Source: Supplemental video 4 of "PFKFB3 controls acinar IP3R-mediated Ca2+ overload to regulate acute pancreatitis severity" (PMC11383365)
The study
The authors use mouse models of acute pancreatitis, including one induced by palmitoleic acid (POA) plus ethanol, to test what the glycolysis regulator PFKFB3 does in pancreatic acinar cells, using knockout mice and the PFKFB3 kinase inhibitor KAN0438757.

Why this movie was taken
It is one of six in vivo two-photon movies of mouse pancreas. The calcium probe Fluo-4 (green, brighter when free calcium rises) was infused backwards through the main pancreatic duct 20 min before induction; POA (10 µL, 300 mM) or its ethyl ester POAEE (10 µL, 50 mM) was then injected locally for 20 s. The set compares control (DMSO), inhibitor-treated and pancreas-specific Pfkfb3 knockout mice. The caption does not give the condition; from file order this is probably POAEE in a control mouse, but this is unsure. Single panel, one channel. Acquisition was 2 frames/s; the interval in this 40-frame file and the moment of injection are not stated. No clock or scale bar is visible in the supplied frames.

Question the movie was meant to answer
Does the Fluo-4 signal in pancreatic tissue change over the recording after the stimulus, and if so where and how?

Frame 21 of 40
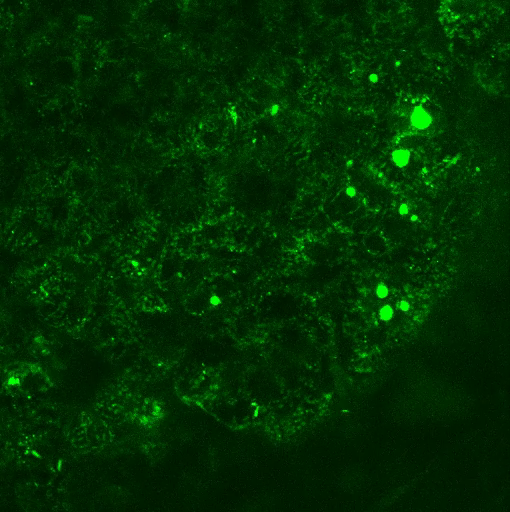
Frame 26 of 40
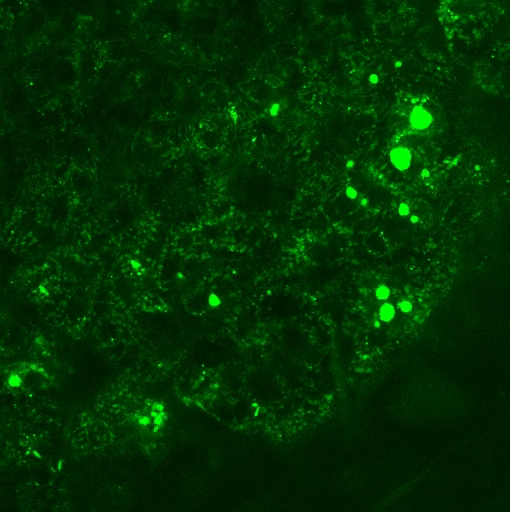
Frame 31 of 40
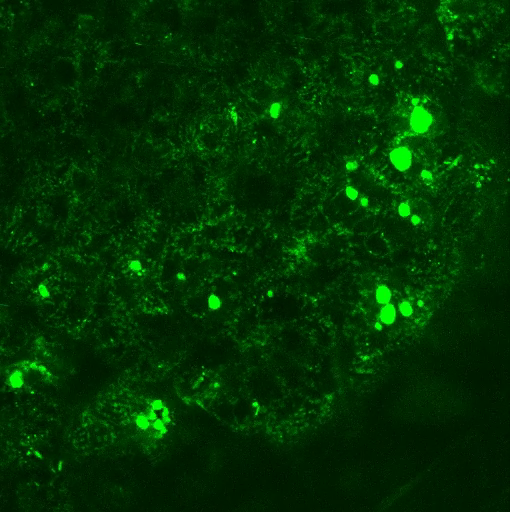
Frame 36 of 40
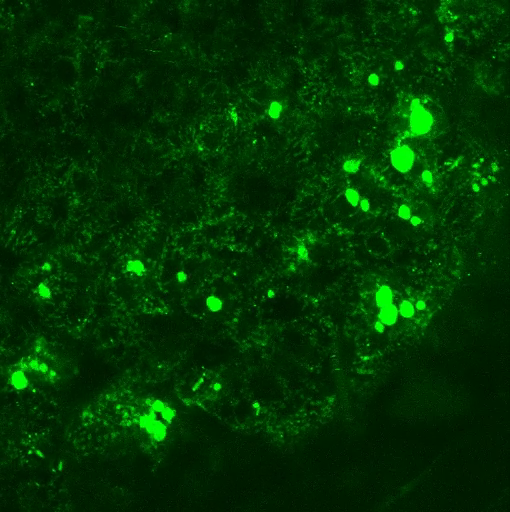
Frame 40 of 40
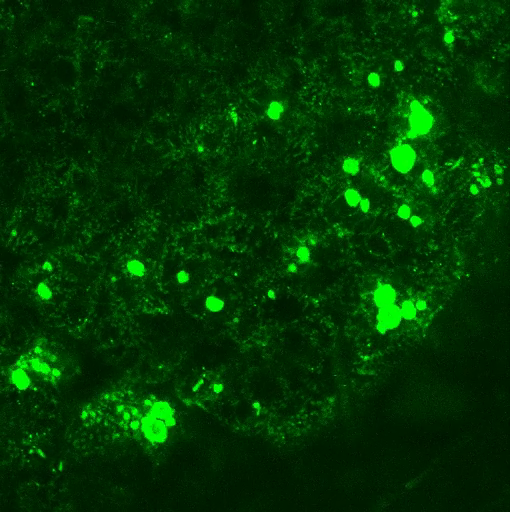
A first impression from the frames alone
One acinus shows a two-stage response: a ring around a dark core, then scattered small bodies through the cytoplasm. Seen: a cluster rings a dark core from about frames 24-29 and swells into a nearly closed mass. From about frame 34 the cell bodies beside it become more granular, and by frames 38-40 they contain many separate round bodies. The acinus beside it stays mostly dark. Inference: the order could reflect apical compartments failing first and then compartments deeper in the cells, through inward trafficking of vacuoles or a spreading cell-level failure. Dye reaching those cells later would look similar. This is a possible stage marker that no other acinus in the field has clearly reached.

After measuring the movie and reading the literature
Acinus brightens at one pole, then throughout
In one cluster of pancreatic cells a tight group of glowing bodies forms first and many small ones appear in the cell region beside it about 20 seconds later; 5 of 11 such regions across four movies show this order, no outward spread could be demonstrated, and laser damage is not excluded.

The tests that would settle the interpretation cannot be run: there is no lumen marker, cell-border marker, dead-cell dye, or scan of loaded tissue without a stimulus. What remains is a timing result with an unknown cause.

The sequence is real in the named acinus. Granules brighten by frames 18-20, several bodies swell and merge, then many small ones appear beside them. Thirteen bodies near the core begin at median frame 24 and 22 farther ones at 33.5, about 19 seconds later if the movie spans the 80 seconds of Fig. 5F. The order holds at four thresholds and survives a permutation that corrects for choosing the origin (p = 0.006). Two neighbouring regions barely change.

The "dark core" is probably not a pre-existing lumen: its pixels brighten to frame 26, darken as a gap opens, and fill by frame 40. Nor was a spreading wave demonstrated. Onset among the far bodies is unrelated to distance (rho 0.12, p = 0.61), but the confidence interval still allows a slow spread of about eight frames. A cell-level change is the simpler reading, not a proven one.

The order is neither unique nor general. Of 11 testable regions chosen by eye across four movies, five pass: one of four here, two of three in video 1, two of two in video 2, none of two in video 5. Videos 1 and 2 used POA, so with the ester it is one of six. The left-edge acinus looks two-step but does not pass (p = 0.49). The knockout movies have no growing bodies to test.

Cause is the larger doubt. In videos 2, 4 and 5 bright bodies grow from the first frames, before the plotted stimulus, and growing, multiplying spots are a known effect of repeated multiphoton scanning. The knockouts lack them but show another plane or smaller-looking acini, so dose may differ. The dye-only control lasts 20 s and reports a mean, which in this movie is flat while bright area doubles. Against pure photodamage, growth accelerates later, and video 1 is nearly flat until about frame 9. The injection moment is uncertain.

The paper prints this movie's end frames and an ROI trace, not the order; Fig. S11 has no imaging. Apical-to-widespread redistribution in ester pancreatitis is the nearest known result, and large acinar vacuoles are known. What could be new is only the order and lag in living tissue. The deciding test is equal scanning of Fluo-4-loaded wild-type pancreas with vehicle for 80 s.

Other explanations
1. Scan-driven photodamage (about 50% as a substantial contributor; deciding control does not exist in the data). For: bright area grows before the plotted stimulus: video 4 312 to 602 px, video 2 339 to 974, video 5 73 to 249 by frame 10. PMC4208781 reports spots growing in number and size on repeated scanning. Against: growth accelerates later (37, 74, 392 px/frame in video 4); video 1 is nearly flat to about frame 9, then climbs; videos 3 and 6 lack it. But 3 shows different tissue texture and 6 smaller-looking acini (probably lower zoom and dose, inferred). If injection filled 0-20 s the early growth is not pre-stimulus.
2. Graded spread from the core, or inward trafficking (about 15%, raised because the slope CI allows a slow spread of up to about 8 frames). For: near before far. Against: no distance order among 22 far bodies at any of four thresholds; no body seen travelling, though bodies were not tracked individually.
3. Late dye arrival (about 10%). For: ductal loading. Against: dye given 20 min before induction; ordinary baseline at later bodies.
4. Focus change or glare (about 5%). Against: bodies about 70 px away brighten while nearby tissue stays nearly flat.
5. Endocytic vacuoles as the identity of the bodies: untested; size-compatible only if the scale bar applies, and reported vacuoles form over minutes with other stimuli.
6. Chance order among scattered bodies: excluded here (p = 0.006), not in 6 of 11 regions.

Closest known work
Nearest, PMC4112447 (opened): in ethanol/POA pancreatitis carboxyl ester lipase goes from apical to widespread apical and basolateral, as early as 15 min; POAEE kills acinar cells. Same: toxin class, apical-to-widespread pattern. Differs: fixed tissue, an enzyme, not timed in one acinus. Left as new: the order and lag within about a minute in living tissue, if it is not laser damage.
PMC6023832 (opened): giant endocytic vacuoles (above 2.5 um, up to 12 um) from compound exocytosis, which can rupture or reach the basal membrane. Differs: CCK/TLC-S, isolated cells, extracellular dye, minutes.
PMC4208781 (opened): spots that multiply and grow under multiphoton scanning; label-free, mostly brain.
PMC9406838, PMC4303308, PMC7469629 (search openings only): vacuolation after pancreatitis inducers. PMC6203801, PMC9165796 (search openings only): in vivo two-photon and slice acinar calcium imaging; no such sequence in the openings.

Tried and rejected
Weak distance trend without motion tolerance (rho 0.42, p = 0.03) vanished with motion tolerance and at four thresholds. Pre-existing bright puncta as seeds: no. First repeat test chose each origin from its earliest bodies, which favours near-first; replaced by a permutation that repeats that choice. This removed video 5 from the repeats (p 0.02 to 0.17) and left main left edge (p = 0.49, n = 13), right margin (p = 0.09), upper right (p = 0.65), video 1 left (p = 0.46), video 5 upper (p = 0.069) unsupported; right tip untestable (n = 9). Searches for acinar photodamage and apical-to-basal ester vacuoles gave no direct match.

